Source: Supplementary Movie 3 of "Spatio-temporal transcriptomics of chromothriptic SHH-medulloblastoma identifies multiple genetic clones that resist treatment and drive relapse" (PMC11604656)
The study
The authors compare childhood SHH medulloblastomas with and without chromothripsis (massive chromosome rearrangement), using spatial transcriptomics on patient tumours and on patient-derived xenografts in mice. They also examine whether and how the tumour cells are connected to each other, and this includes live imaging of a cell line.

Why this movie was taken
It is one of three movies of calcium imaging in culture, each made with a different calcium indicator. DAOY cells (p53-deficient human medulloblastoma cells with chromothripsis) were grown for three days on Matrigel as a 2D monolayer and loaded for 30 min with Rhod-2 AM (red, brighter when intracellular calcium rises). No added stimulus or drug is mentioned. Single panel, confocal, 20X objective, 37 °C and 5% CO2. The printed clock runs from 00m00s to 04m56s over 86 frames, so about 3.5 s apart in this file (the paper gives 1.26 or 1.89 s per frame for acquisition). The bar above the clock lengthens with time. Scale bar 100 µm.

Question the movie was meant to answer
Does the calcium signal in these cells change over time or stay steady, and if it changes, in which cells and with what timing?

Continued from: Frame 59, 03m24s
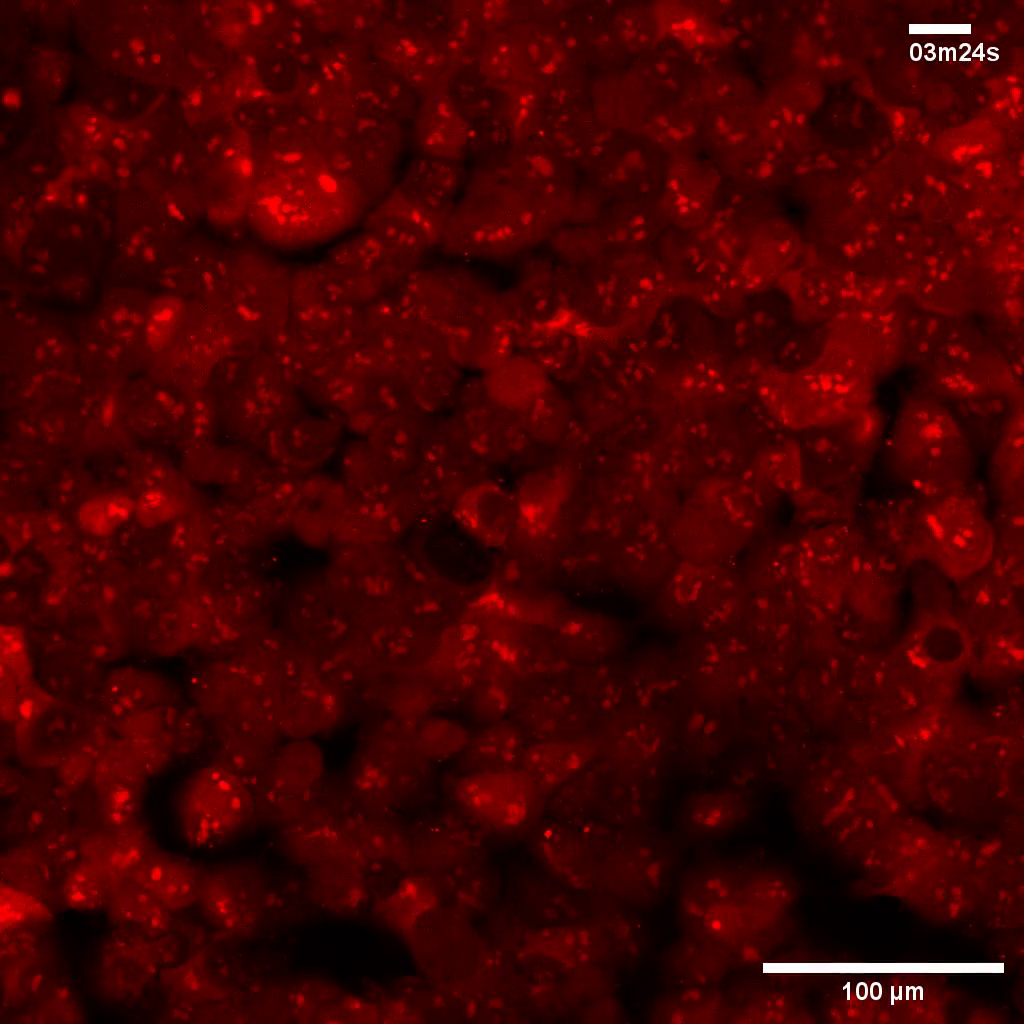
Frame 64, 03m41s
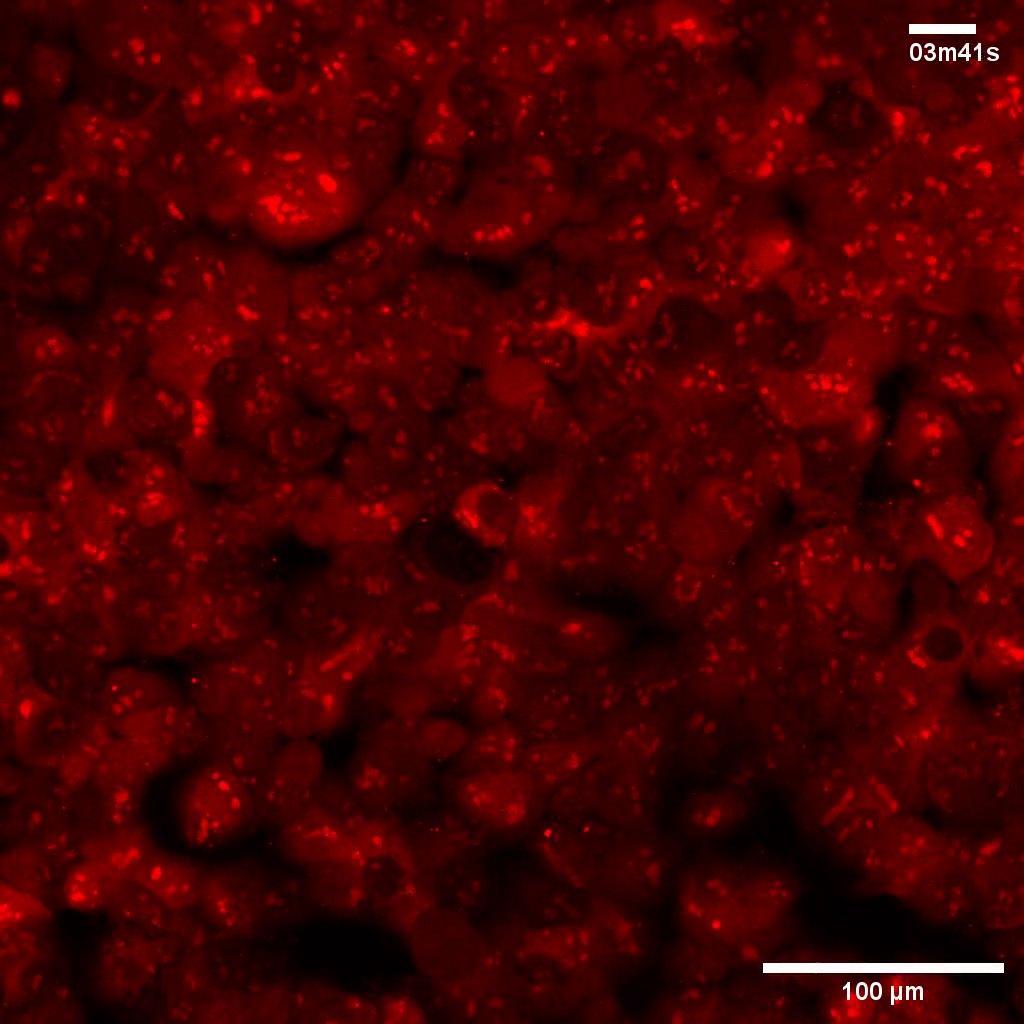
The angular DAOY cell fires again after a pause of about 60 s, having fired every 19-26 s earlier. Its Rhod-2 signal had sunk to its lowest level of the recording and is only just lifting at 204 s; it is strong at 207 s, peaks around 209-211 s, is falling at 215 s and has lost about two thirds of its gain by 221 s. This is the largest rise it has made so far. A fuller endoplasmic reticulum after the long pause would fit, as would a burst of calcium entry. The signal fills the same body, with its small dark basal pocket, to a sharp border, and dots re-emerge as it drops, so the change is mainly cytosolic. The row of dots just below brightens at 215-221 s, possibly mitochondria taking up calcium in an adjoining cell or process, though most other neighbours stay steady.

The compact cell seen earlier fades by about 211-215 s while its neighbour's dots persist and cells around the pair brighten, which would fit short-range IP3 or ATP signalling. An elongated cell beside a gap rises at 215 s and another below it by 221 s, but a cell about 240 µm from the angular one also brightens. No front joins them, so local coupling remains possible and sheet-wide timing unsupported.

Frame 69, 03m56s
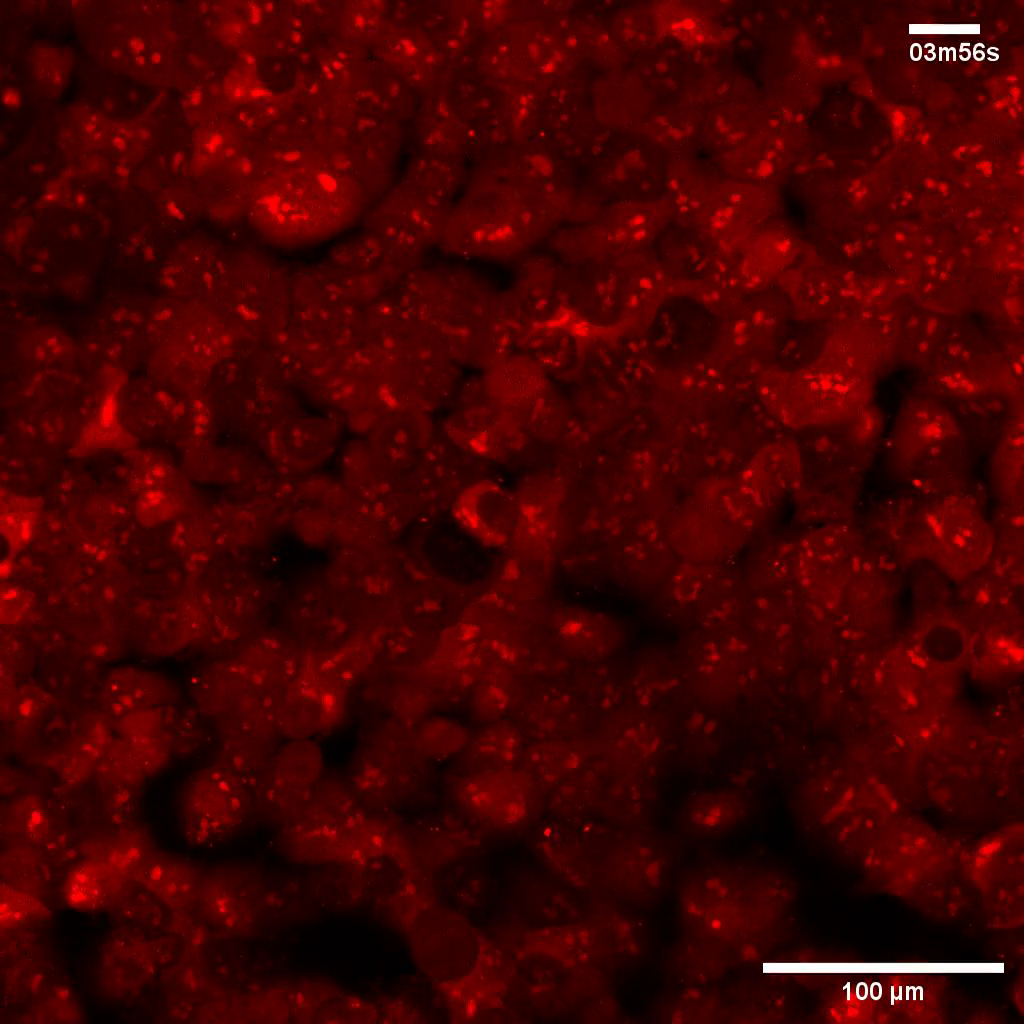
The triangular DAOY cell beside the angular one now builds a calcium rise gradually, its third after those near 43 and 115 s: its Rhod-2 signal edges up by 226 s, is clear at 230 s and remains strong at 234-236 s, spreading from a bright narrow process into its broad base. That slow climb would fit continued store release or calcium entry outpacing pumping. A cell at the sheet's edge, about 60 µm away, starts slightly earlier, about 221-224 s, is near its brightest at 230 s, then dims only slightly. The dotted cell between them stays steady, so no visible relay joins the pair.

Just below the edge cell, a neighbour brightens by 236 s, about 6 s later and 30 µm away. That delay would permit slow IP3 or ATP spread, but a cell over 400 µm from the triangular one is also brighter by then. Meanwhile, an elongated cell beside a gap peaks around 224 s and slowly fades, and the cell bordering the central gap loses much of its diffuse signal by about 226 s and more by 236 s. The angular cell itself stays low. Independent firing still explains the wider pattern best.

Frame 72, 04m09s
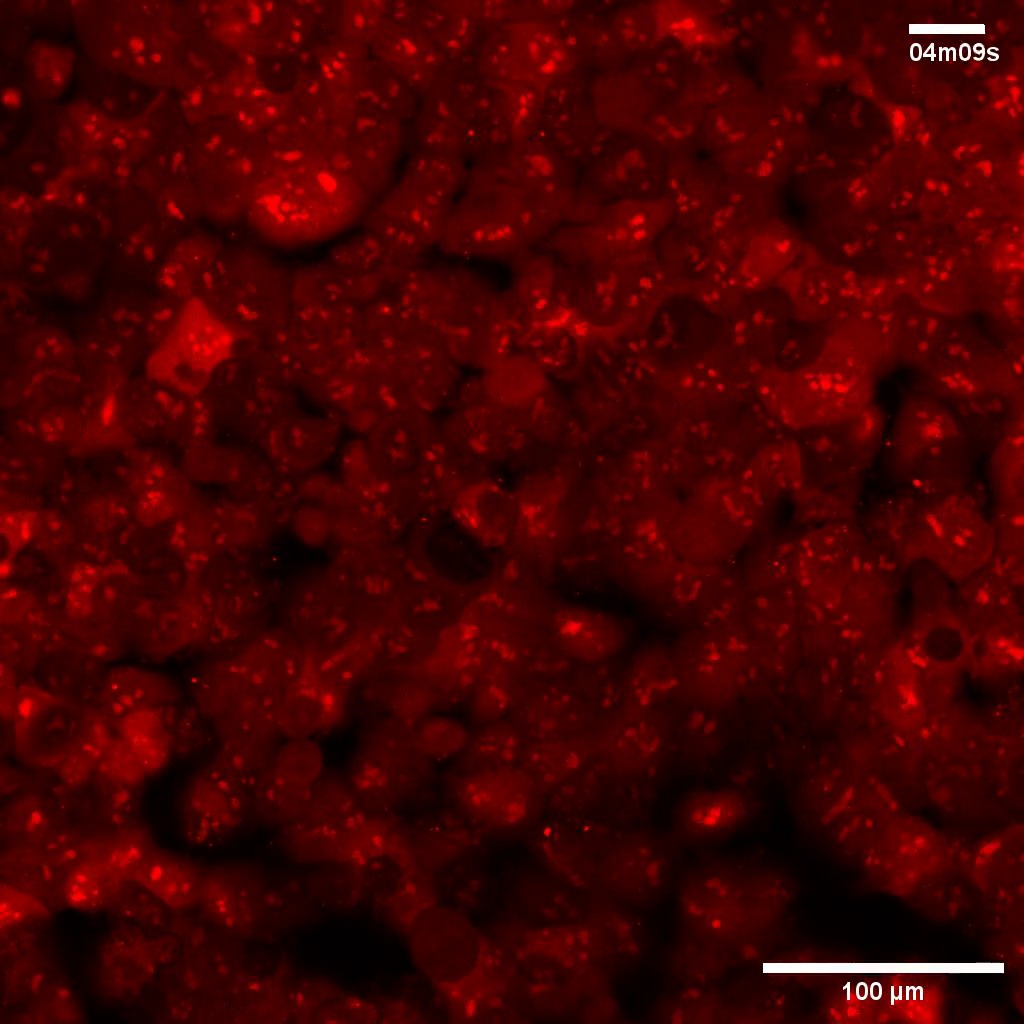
The angular DAOY cell with the dark basal pocket fires again, about 33 s after its previous peak, as the triangular cell about 50 µm away recovers. Its Rhod-2 signal is only slightly raised at 236 s, strong at 241 s, highest at 243 s and modestly lower at 249 s. Diffuse signal masks its dots at the peak and they re-emerge as it falls, so the change is mainly cytosolic; fast store release or calcium entry, with clearance just beginning, would fit. The pocket in its base stays unfilled, perhaps a vacuole. Adjoining cells show no matching rise, so any coupling does not visibly recruit them.

The triangular cell's base dims by 243 s while its narrow process stays bright. That handoff would permit IP3 or ATP signalling, but a cell about 145 µm from the angular one and the cell beside the vacuole-like space, over 300 µm away, also brighten by 241 s. That last cell also rose near 73 and 155 s, so it returns every 80-90 s on a schedule of its own. The crescent cell and an edge cell fade meanwhile. Independent firing remains simpler, though the 243-249 s clock jump hides part of the sequence.

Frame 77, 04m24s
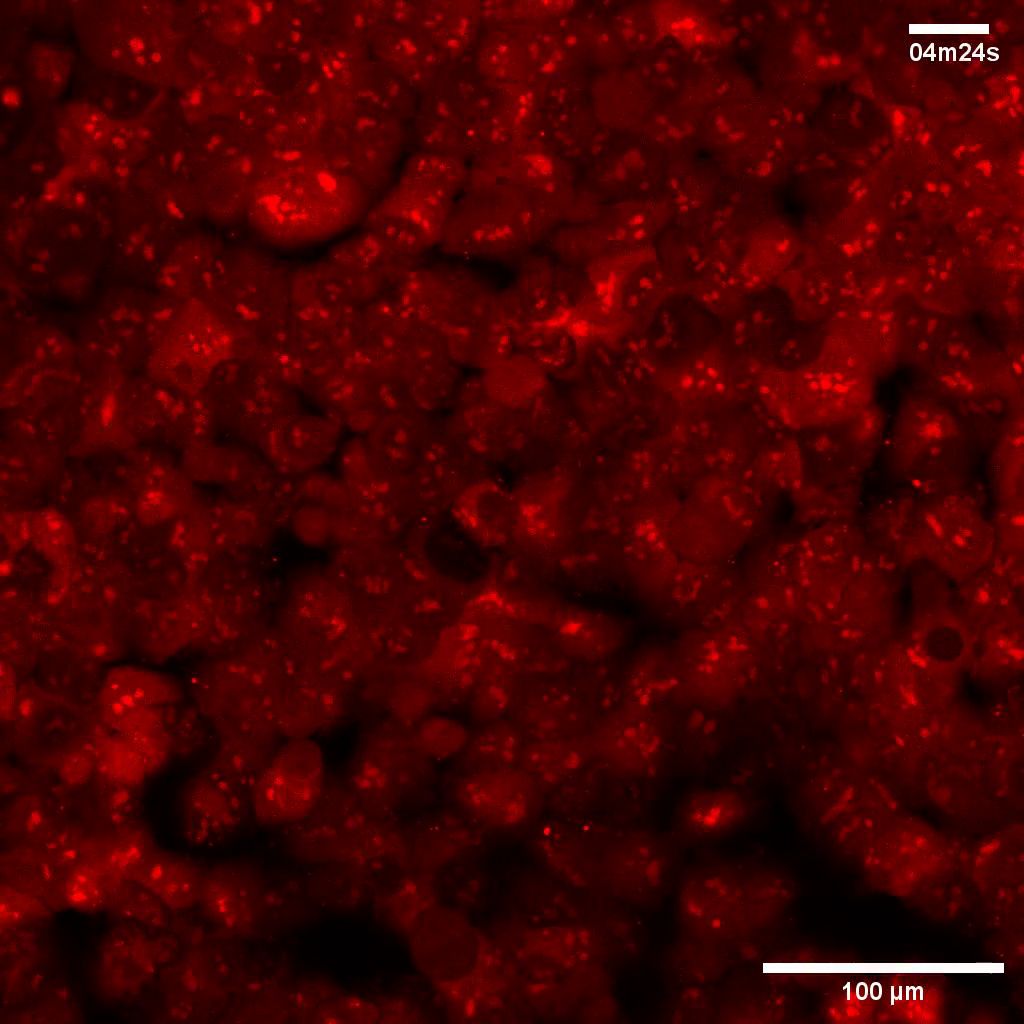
The polygonal DAOY cell now clears its calcium: its Rhod-2 signal drops steeply from 249 to 253 s, then lingers slightly above its neighbours at 264 s, with its dots visible again. Fast pumping or mitochondrial uptake once release stops, followed by slower pumping, would fit, and the whole transient lasts roughly 15 s.

Other cells take over. An elongated cell beside the domed one brightens by about 256 s and stays high. A cell about 90 µm away, next to bright branching processes, is up by 260 s. That delay would permit a wave of ordinary speed, but cells between them show no clear front. An oval cell beside a gap, about 250 µm from the second, climbs gradually to 264 s, when a crescent of cytoplasm at the sheet's edge also brightens. Near that edge, a dotted cell brightens by 260-264 s against a neighbour already high, so short-range IP3 or ATP signalling remains possible there. Across the sheet, separate firing still fits best.

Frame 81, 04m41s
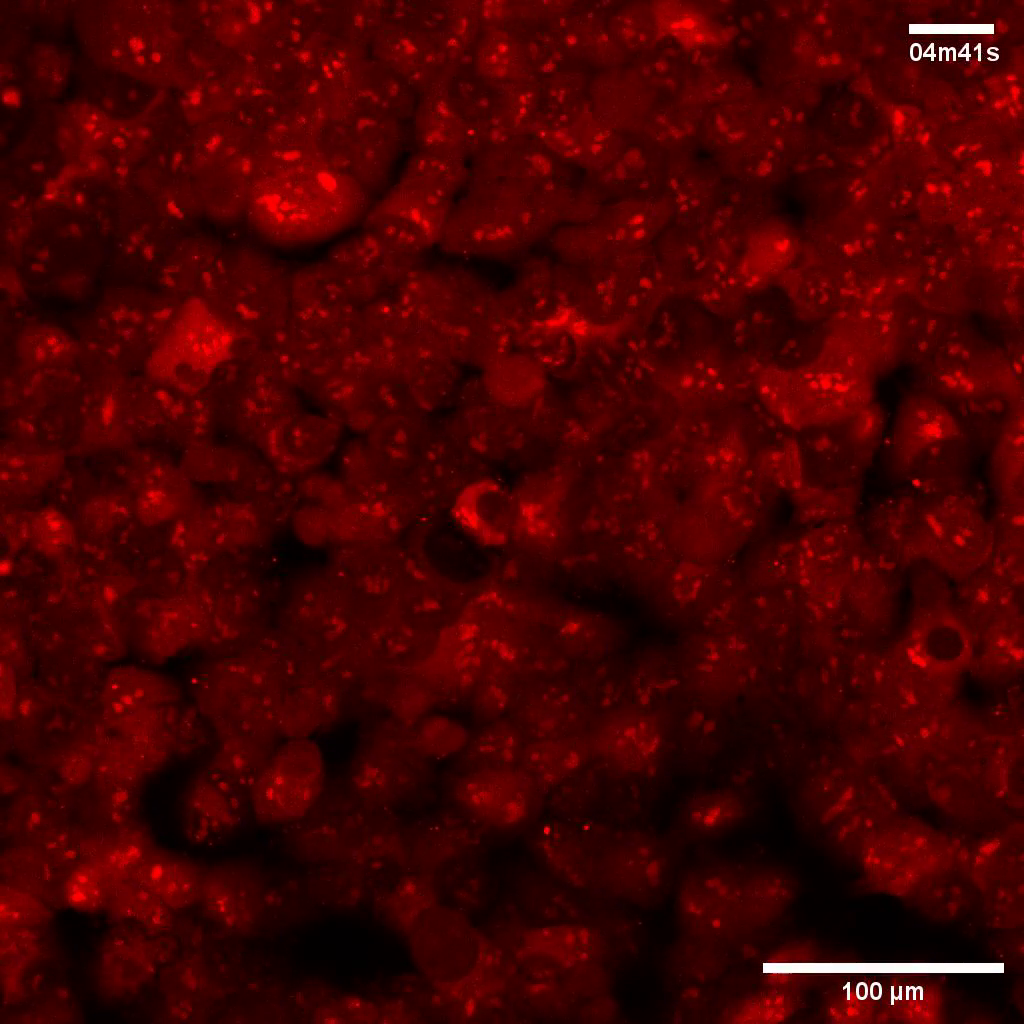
The angular DAOY cell with the dark basal pocket rises once more, but weakly: its Rhod-2 signal creeps up from about 264 s, is modest at 272-273 s and higher across its body at 281 s, nearly 40 s after its earlier peak, with less than half that transient's gain. A store only partly refilled by SERCA before renewed IP3-receptor release would fit, or a weaker bout of calcium entry. Its spacing has lengthened from 19-26 s early on to 33-40 s now. The 273-281 s clock jump hides the main rise. The crescent-shaped cell beside the dark space climbs visibly by 270-272 s and strongly by 273-281 s.

The rim of cytoplasm around the vacuole-like space brightens slightly by 272-281 s, whereas the cell beside it, which was high near 241 s, keeps fading. These adjoining cells thus differ, and neither tracks the angular cell over 300 µm away. At the sheet's edge, signal concentrates in one lobe of the cytoplasmic crescent by 270 s and loses about half of that by 281 s. A cell about 60 µm away brightens from 270 s, peaks near 273 s and is still raised at 281 s; slow IP3 or ATP spread could explain that, but it also fired near 39, 109 and 180 s, and no relay joins them.

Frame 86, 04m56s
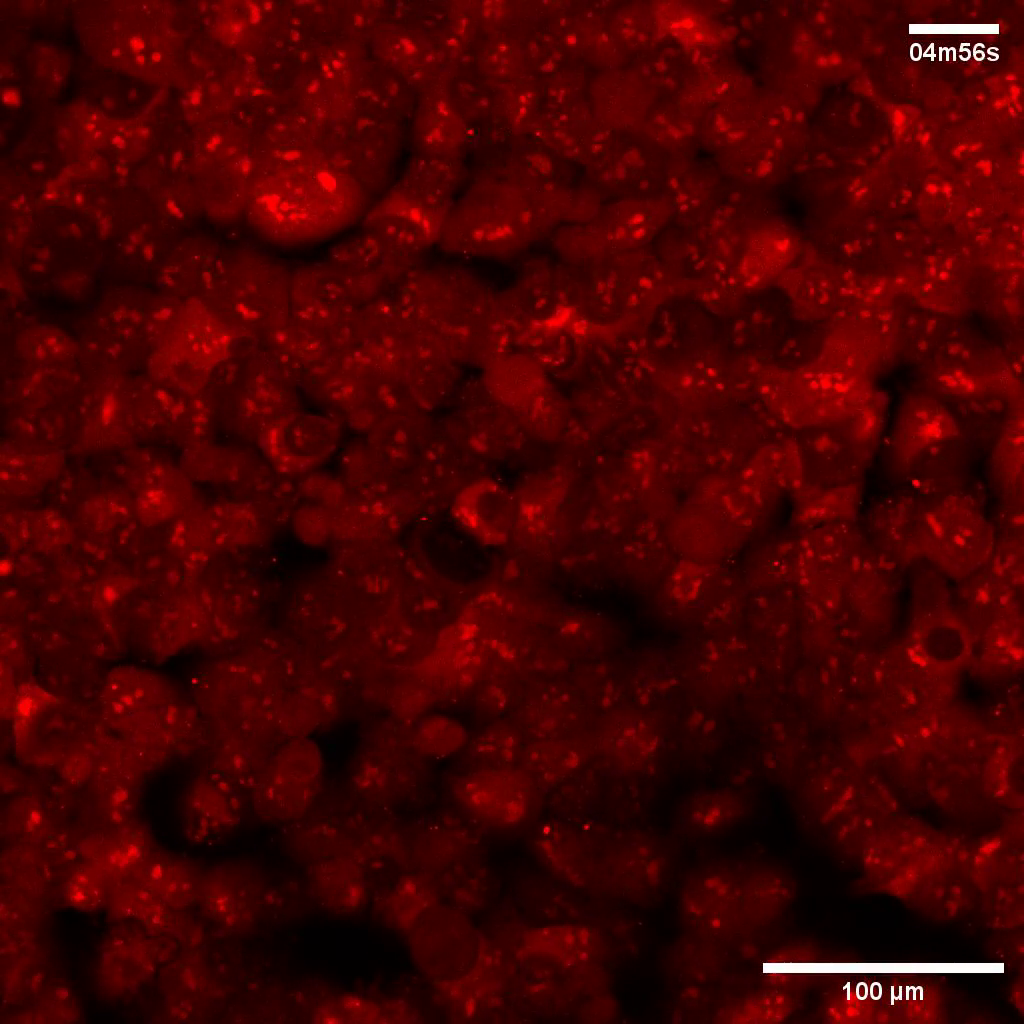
DAOY cells are still exchanging one scattered active set for another as the recording ends. The angular cell with the dark basal pocket clears its last, weaker calcium load: Rhod-2 stays high at 283 s, is clearly lower by 289 s and by 296 s is back near the level from which it rose, as its dots re-emerge. Pumping by SERCA and the plasma membrane would fit. The crescent-shaped cell, the rim around the vacuole-like space and the oval cell beside a gap also fade, the oval cell more gradually.

Meanwhile, a cell at the sheet's edge, about 165 µm from the angular one, rises by 290 s and stays bright at 296 s, strongest at one end. No front reaches it, though the 283-289 s clock jump could hide one.

Over five minutes, calcium changes without a stated stimulus in individual cells. Only a small part of the sheet is raised at any moment, but about three quarters of it takes part at least once and nearly half more than once. Many cells repeat, each at its own pace: about 20-60 s in the angular cell, 70-120 s in several others. Separate timing fits best, and cells side by side agree in timing no better than cells far apart. Rare or weak local IP3 or ATP coupling is still possible, which blockers could test.

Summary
DAOY medulloblastoma cells in this nearly confluent sheet raise and lower calcium without a stated stimulus. At any moment only about an eighth of the sheet, on average, has Rhod-2 clearly raised, but over five minutes about three quarters of it does so at least once and nearly half more than once. This agrees with earlier Fluo-4 work on DAOY cells, where about two thirds showed spontaneous peaks within a minute (PMC11939613). Many cells repeat at their own pace. One angular cell, fading from a rise as recording starts, peaks near 34, 60, 79, 100, 124 and 149 s, pauses for an hour-glass-like minute of low calcium, then peaks near 210, 243 and 282 s. Slower cells return after roughly 70-120 s. Transients last about 15 s in the angular cell and 30-60 s or more in others. Signal usually fills the body and stops at its border, so the change is mainly cytosolic. Release through IP3 receptors, then pumping by SERCA and the plasma membrane, would explain the shape. In DAOY cells a calcium-channel blocker stopped such signals and ryanodine did not (PMC11939613), so entry probably matters too; ryanodine does not test IP3 receptors.

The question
The calcium signal changes over time, in scattered cells, each with its own timing. The movie answers this clearly for individual cells: compare the angular cell at 01m04s, when it is bright, with 02m44s, when it has largely recovered, and the gap-surrounded cell at 03m01s and 03m24s. Stable cell positions, a domed cell that stays nearly constant, and opposite changes in nearby cells argue against focus drift or bleaching.

Shared timing finds little support. No common beat or travelling front appears, distant cells can start within seconds of each other, and cells beyond one cell width agree no better with near neighbours than with far ones, even allowing delays of up to about 24 s. Sequences such as those near 39 and 115-124 s are therefore probably chance. Clock jumps of up to about 8 s could hide brief waves, rare or weak coupling could escape notice, and Rhod-2 gives no absolute calcium level.

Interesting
1. The angular cell fires almost rhythmically, every 19-26 s, while its calcium between peaks stays raised; it then pauses for about 60 s at its lowest level, makes its largest rise, and continues more slowly. A falling and returning drive (IP3 or entry), with the store refilling during the pause, could explain this. I am sure it is one cell and of the times, much less of the mechanism. Thapsigargin, IP3-receptor block and calcium-free medium, with single-cell traces, would separate release from entry.

2. Rhod-2 dots persist as the diffuse signal falls, for example in the gap-surrounded cell at 03m24s. In the companion movies, cells with Calbryte-590 lack these rods and cells with Fluo-4 show only finer specks, so the pattern probably reflects where Rhod-2 collects. It is known to gather in mitochondria (PMC12271852), but trapped dye there or in lysosomes would look the same. A mitochondria-targeted calcium sensor, MitoTracker and uniporter block would test this.

3. At least two crescent-shaped cells curve around rounded, dimmer bodies, the central one clearest from 01m04s to 04m56s and the other near 01m45s, and their calcium rises independently. They could be engulfing a neighbour (entosis), or their cytoplasm may just surround a nucleus or vacuole. This is a guess; membrane and nuclear labels in confocal stacks would decide.

